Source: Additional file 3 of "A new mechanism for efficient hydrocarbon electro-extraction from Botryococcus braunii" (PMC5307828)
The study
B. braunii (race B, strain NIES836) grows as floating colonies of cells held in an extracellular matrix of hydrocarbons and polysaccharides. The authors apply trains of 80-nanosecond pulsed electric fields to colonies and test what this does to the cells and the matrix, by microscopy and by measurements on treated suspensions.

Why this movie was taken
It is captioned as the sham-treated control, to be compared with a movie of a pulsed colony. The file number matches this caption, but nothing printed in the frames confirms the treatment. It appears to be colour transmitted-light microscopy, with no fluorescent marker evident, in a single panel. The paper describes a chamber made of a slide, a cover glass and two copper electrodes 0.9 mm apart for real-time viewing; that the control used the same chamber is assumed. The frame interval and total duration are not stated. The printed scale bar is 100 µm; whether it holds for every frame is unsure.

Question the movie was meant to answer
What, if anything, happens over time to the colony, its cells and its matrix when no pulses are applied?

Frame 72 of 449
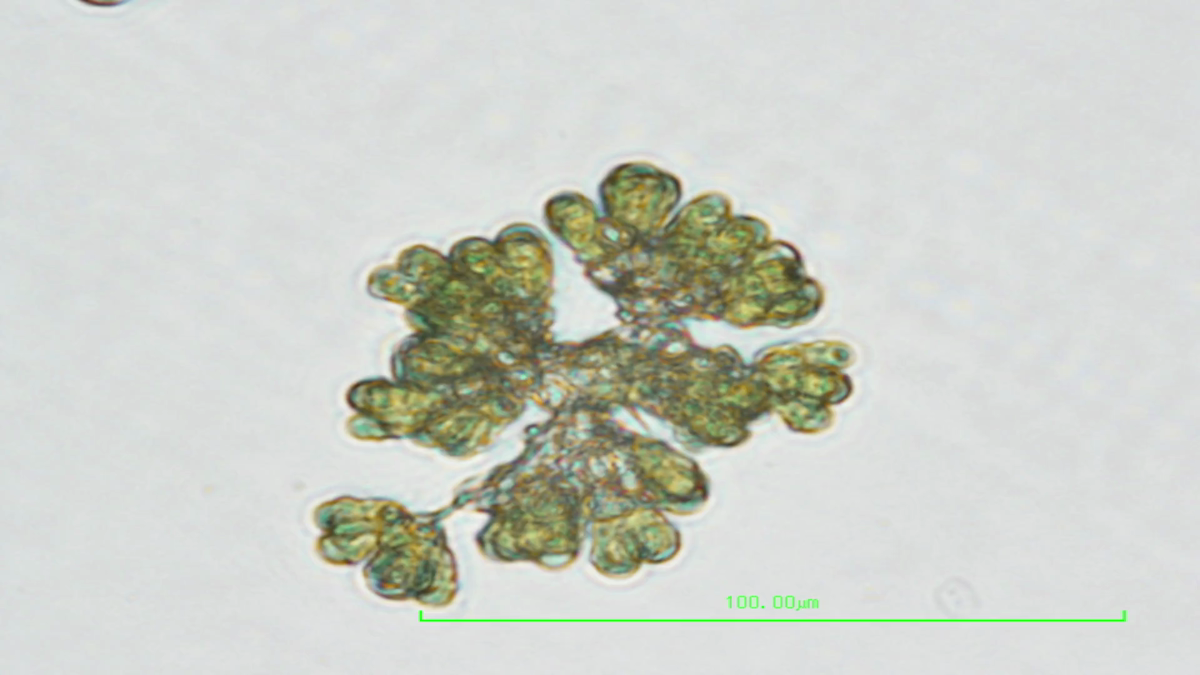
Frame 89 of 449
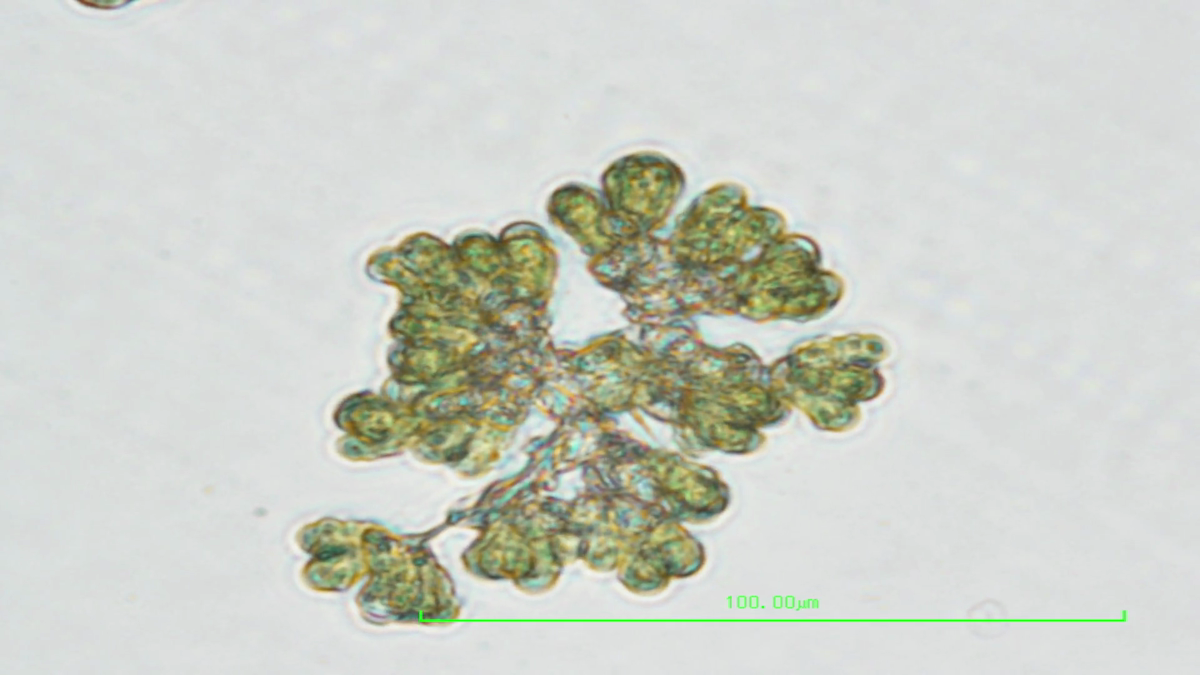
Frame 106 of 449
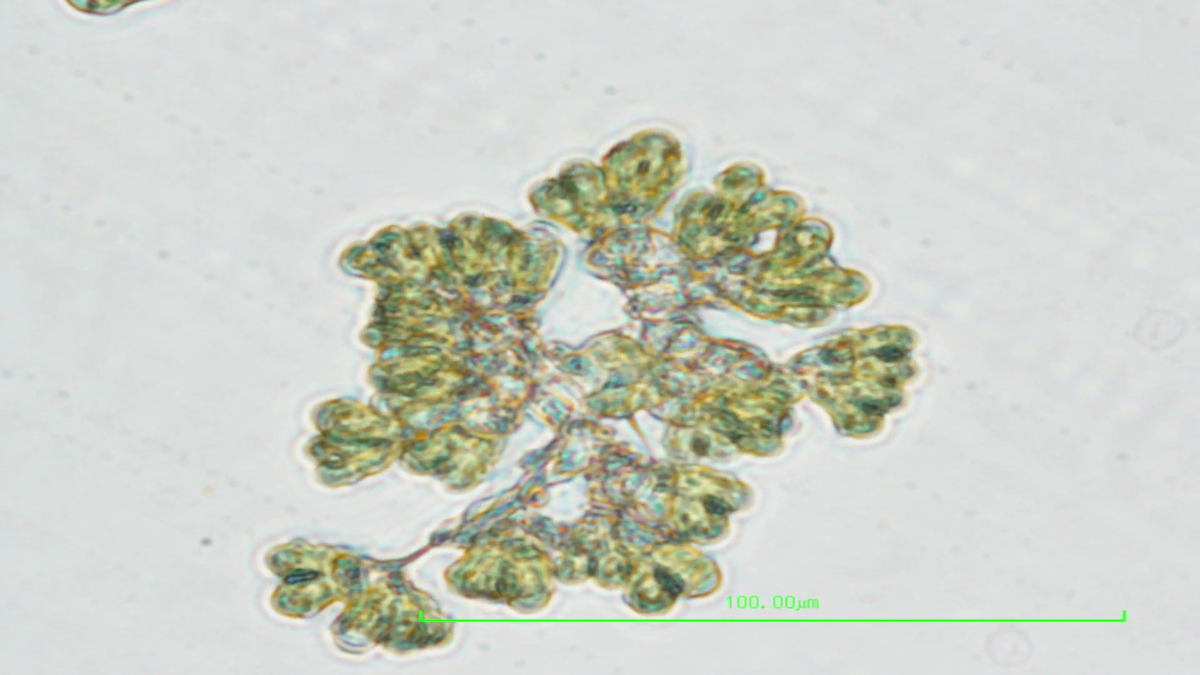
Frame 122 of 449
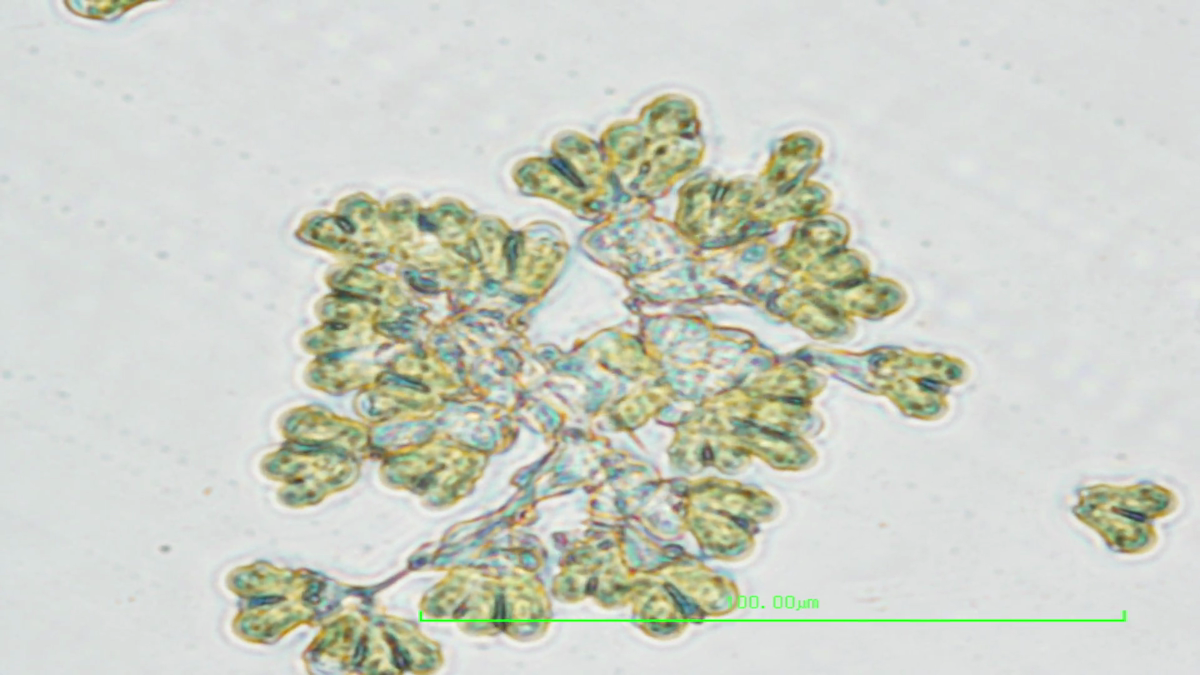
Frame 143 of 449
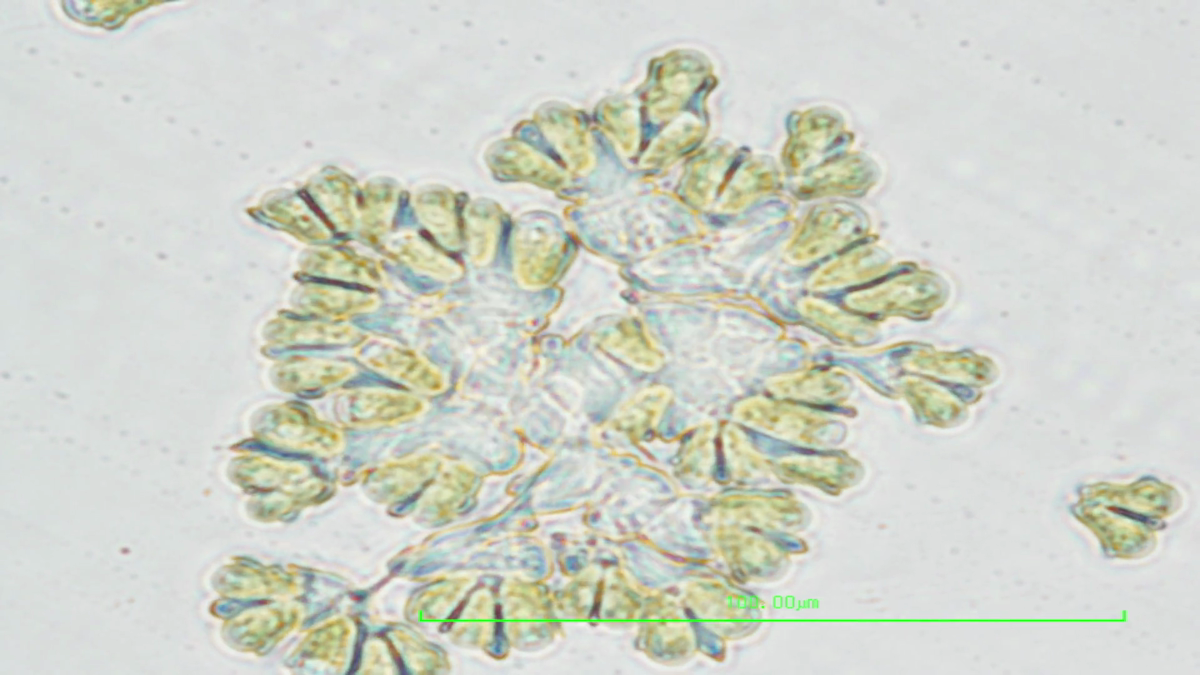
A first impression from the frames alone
Probable oil gathers between cells long before any drop leaves. Seen: dark wedges between cells are visible in the outer clusters by about 103-116, become common around the rim by 129-143, and only then do tongues and drops appear (around 150-154). Later tongues emerge from the same kind of clefts. Inference: oil is first displaced from the matrix into connected pockets between cells and is retained, perhaps by capillarity or an outer sheath, until a threshold pressure is passed. The small peripheral clusters appear among the first to show it. That would make release a two-step process, collection and then breakthrough, in an unpulsed colony.

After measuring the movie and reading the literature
Oil wedges between cells swell, then slide out
As a cover glass flattens one untreated Botryococcus colony, dark wedges of probable oil between rim cells widen and then lengthen outward into tongues and drops, step by small step, with no sign in the images of a barrier suddenly giving way.

Two things cannot be settled here: no lipid stain can be read in this movie, and nobody measured plate spacing or pressure. What follows concerns ten selected clefts of one colony.

Botryococcus cells sit like a bouquet around shared oil. The supplement says cover-glass pressure pushes oil out in this very movie, with 10 s between frames. Does oil first collect between cells, held back until it breaks through?

The wedges are real and come first. They are visible in the right-hand cluster by frames 90-103 and common by 123-143; drops detach from 151-153. All ten wedges run into tongues, and three are seen shedding a drop. With the stained hydrocarbon between rim cells in Fig. 2c, oil is much the likeliest content. But the first reader dated the tongues too late: one protrudes at 118-122, and nine of ten tips pass their neighbours at about 124-140.

Collection has partial support, more than I first allowed. In the four wedges measurable from frame 112, projected area rose 2.1-3.2 fold before the tip passed the cells, against 1.09-1.93 fold for the tissue around them. Four others also grew but from almost nothing, which unmasking could explain; two did not grow. One grower lies in a fragment already cut loose, so its oil cannot have come from the colony core after 110. Darkness disagrees: it fell in five of ten wedges and rose in three. Area is not volume, so gathering remains inferred.

A threshold is not shown. Outward steps stay at or below 4 px per frame in nine of ten tips; the tenth has a tracking fault. The fragment held its wedge while hardly flattened, linear scale 0.897 to 0.909 over frames 114-126, and its tongue came as flattening quickened. Against my reading, eight clefts sit in patches that spread 1.18-1.93 fold first, so a slowly yielding sheath is not excluded. The paper says a retaining wall was not often observed.

The pulsed colony cannot test wedges, having almost no cells, though tongues still form there.

The nearest opened paper, PMC3855424, already shows lipid between cells in gently pressed colonies and exuded lipid in firmly pressed ones. The time order and the pre-emergence widening are what is left. I put progressive extrusion without a discrete threshold at 0.65, local gathering before emergence at about 0.42-0.5, and a true threshold at 0.2.

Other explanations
1. First reader's full two-step model (collection, retention, threshold breakthrough). For: 4 of 4 measurable wedges grow 2.1-3.2 fold before emergence; patches expand before tips pass, most in C (1.49) and D (1.93); a polysaccharide colony sheath exists in race B (PMC3855424). Against: the earliest tongue is at 118-122; no release step in 9 of 10 tips; the fragment was barely flattened while it held its wedge; the paper says a retaining wall was not often observed. Smooth motion does not exclude a slowly yielding sheath. Collection step 0.5; threshold step 0.2.
2. Unmasking only: oil is static until squeezed out and only becomes visible. For: 5 of 10 wedges do not darken; C appears as an overlying cell clears at 121-123. Against: area growth in A, D, H, J exceeds patch growth. About 0.25.
3. Medium-filled gaps or focus edges. For: appearance changes with refocusing. Against: 10 of 10 continue into tongues and 3 into free drops. About 0.05.
4. Magnification change. For: the supplement allows it. Against: the fragment keeps its size at 114-126 while the colony grows. Under 0.03 for that interval; untested later.

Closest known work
PMC3855424 (opened, passages) is nearest: race B colonies stained with Nile red show lipid in the intercellular matrix when gently pressed and exuded lipid around colonies when firmly pressed; it also describes the colony sheath. Same place, stimulus and outcome; it has no time course.
PMC5307828 (opened, source): same movie and same cause, with stained stills of oil at and between rim cells; no staging.
Left as new: the time order in one colony (wedge, tongue, drop) and wedge enlargement before emergence in 4 measurable clefts.
Weiss et al. 2012 (sheath; searched for, not found, not opened). PMC6117053 (keyword search inside gave no matching passage).

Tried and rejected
My first-draft reading that wedges are mainly unmasked: weakened by the area test. Wedge darkness as a sign of filling: rejected, it does not measure volume. Whole-colony dark pixels as oil volume: rejected, affected by overlap and thinning. Colony area after about frame 165: unreliable, colony leaves the field. Pulsed movie as a test of wedges: too few cells. First fragment script failed, rerun in a check. Further searches found nothing closer.

